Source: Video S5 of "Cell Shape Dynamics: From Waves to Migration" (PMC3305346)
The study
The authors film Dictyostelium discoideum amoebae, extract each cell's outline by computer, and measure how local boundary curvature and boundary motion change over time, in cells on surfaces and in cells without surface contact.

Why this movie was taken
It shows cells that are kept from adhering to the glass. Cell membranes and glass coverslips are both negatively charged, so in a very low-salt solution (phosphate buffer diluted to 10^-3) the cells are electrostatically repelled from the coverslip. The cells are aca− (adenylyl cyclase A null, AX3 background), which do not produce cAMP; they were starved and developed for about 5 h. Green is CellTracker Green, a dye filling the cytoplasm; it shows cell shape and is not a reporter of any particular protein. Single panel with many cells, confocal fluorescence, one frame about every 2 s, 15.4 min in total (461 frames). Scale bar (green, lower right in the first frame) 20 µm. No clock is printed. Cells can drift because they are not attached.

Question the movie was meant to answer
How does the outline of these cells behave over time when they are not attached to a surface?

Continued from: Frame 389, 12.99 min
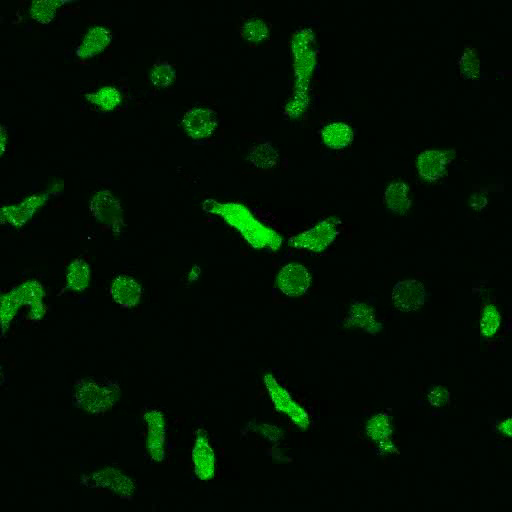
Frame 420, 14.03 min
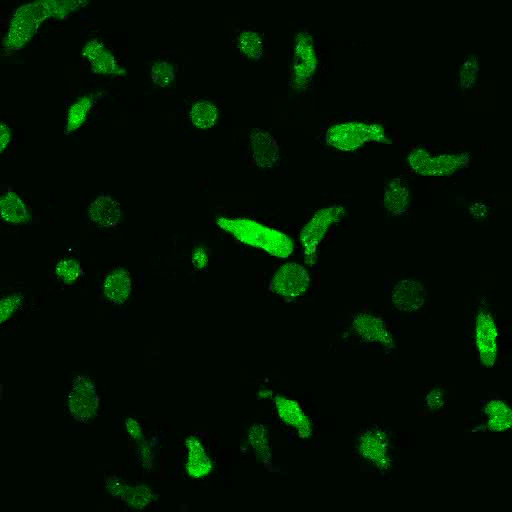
The brightest cell refills its rear while its front turns. Its leading end reduces to a narrow tip at 13.16 min, smooths, then grows a thin projection by 13.53 min. About 10 s later the front points elsewhere, with a corner left on its flank, and by 14.03 min the cell is a smooth spindle. The ring-like compartment disappears in that same step, and dye fills the stalk that held it. Because the stalk stays in view, discharge or inward movement fits better than leaving the slice.

The lower-centre cell contracts by 13.16 min, leaving a ring at its rear that looks detached, then lengthens with a thin tail, again placing compartments at the back.

The bright round cell at upper right goes from about 11 to 19 µm long between two frames 2 s apart just after 13.53 min. A hooked tip shows up about 8 µm away before the bridge to it brightens, and the cell's cross-section then grows by more than half. An arm built out of focus and dropping into the slice fits this better than steady actin growth, though an abrupt pressure-driven bulge is possible. The top-centre rod meanwhile shortens. The cell beside the brightest one shrinks to a dot and returns bent and elongated, probably partly through height. The dim round cell at right remains round.

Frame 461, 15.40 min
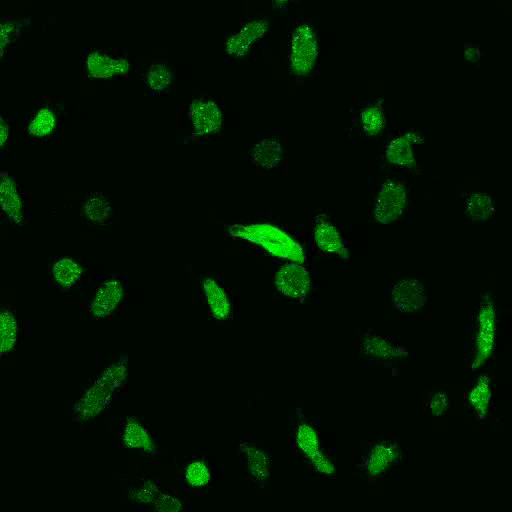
To the end of the movie, cells keep building and erasing ends. The round-ended oval at left grows a thin process, which becomes a necked lobe by 14.73 min, and the neck opens into a smooth body by 15.40 min. The oval at lower left does the same later, gaining a tip, then a knob, then a long rod. These two take tens of seconds, so cytoplasm probably does move into their outgrowths. Meanwhile the bright bottom cell absorbs its narrow end and is round from 14.93 min, and the large round cell stays round.

The brightest cell's rear compartment returns after its earlier loss: it is clear at 14.93 min, gone at 15.17 min while its stalk stays in view, and back at 15.40 min. Repeated loss and refilling favours a contractile vacuole over a macropinosome. Its neighbour also carries a ring on a stalk, opposite an end growing a knob.

The small cell left of them shrinks to a dot, then reappears elongated, probably by re-entering the slice. Over the whole movie, all 13 cells followed throughout that moved more than 10 µm went broadly the same way, while the rounded ones mostly stayed near their places. Reduced adhesion leaves deformation intact: concave waists and side arms often hold position while the cell slides past.

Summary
Without a firm grip on glass, many of these cells still break symmetry, move cytoplasm and change direction. Probably local actin growth starts ends, while myosin II contraction squeezes the remainder; neither protein is labelled. At 0 min round, elongated and lobed cells already coexist. From 0.84 min some lengthen or branch within seconds. Fronts fork, compete and resolve (1.27–2.28, 7.26–7.90, 11.92–12.25 min). Losing arms are absorbed, often after passing toward the rear. New ends also appear as small knobs that later join the body through a neck (3.88–4.25, 14.73 min), some of them arms entering the focal slice. Cells round up and repolarise: the large round cell near the centre grows points several times (for example 5.89, 8.37 and 10.45 min) and is round at 15.40 min. The dim round cell to its right stays round and shifts by less than 1 µm in 15 min. That is too still for a free cell, so it is probably stuck. Cells that travel share a direction: by 15.40 min all 13 fully followed cells that moved more than 10 µm went the same way, elongated cells at about 3 µm/min and rounded ones at under 1. At 15.40 min the mixture persists, with no general collapse into spheres. Because aca− cells make no cAMP, they do not need to exchange it to do this.

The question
The outline remains dynamic: ends form, split, fill and vanish, and bulges or waists shift rearward relative to the cell. The clearest cases are the branched cell's waist (1.67–2.81 min), the brightest cell's flank bulge (4.75–5.16 min, roughly 15 µm/min rearward relative to the cell's centre) and the lower-centre cell's side arms (11.92–12.25 and 12.39–12.86 min). These features nearly hold position in the field while the cell passes them. On the large round cell a blunt point slides about 75° along the margin in 14 s (5.89–6.13 min); its internal spots seem to turn less, so a travelling deformation is likelier than rotation. Other work on suspended Dictyostelium found side bumps running to the rear at about 13 µm/min (PMC3212573). The movie answers partly: it shows persistent deformation and travelling features, but not their regularity across the population. That needs outline tracking, and height changes, common drift and residual contact complicate the reading.

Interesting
1. The brightest cell travels about 50 µm between 3.68 and 15.40 min, in the direction most moving cells share. A common cue followed by polarised cells, or a weak flow carrying those not held, could each explain it. The stationary round cells do not exclude flow, because they may be tethered. I am confident of the displacement, not the cause. Tracer beads, a reversed chamber and interference reflection imaging would separate swimming, drift and weak crawling.

2. Ring-like compartments often sit at the rear, and the brightest cell's disappears and returns (14.93–15.40 min). Contractile vacuoles are known to gather at the rear of migrating Dictyostelium (PMC9344532), and the dilute medium should keep them busy. Confidence is moderate, since rings sometimes lie forward. Dajumin-GFP, fluorescent dextran and changes in osmolarity would separate vacuoles from macropinosomes.

3. Some cells gain 8–10 µm within 2–6 s (3.3 and 13.56 min), and the far tip shows before its stalk. Arms grown out of focus and dropping into the slice are the likeliest reason. Blebs are also possible: in other work they expand abruptly, while pseudopods grow more slowly and steadily (PMC7007555). Confidence in any mechanism is low. Fast z-stacks with actin and membrane markers, in wild-type and myosin II-null cells, would distinguish these.

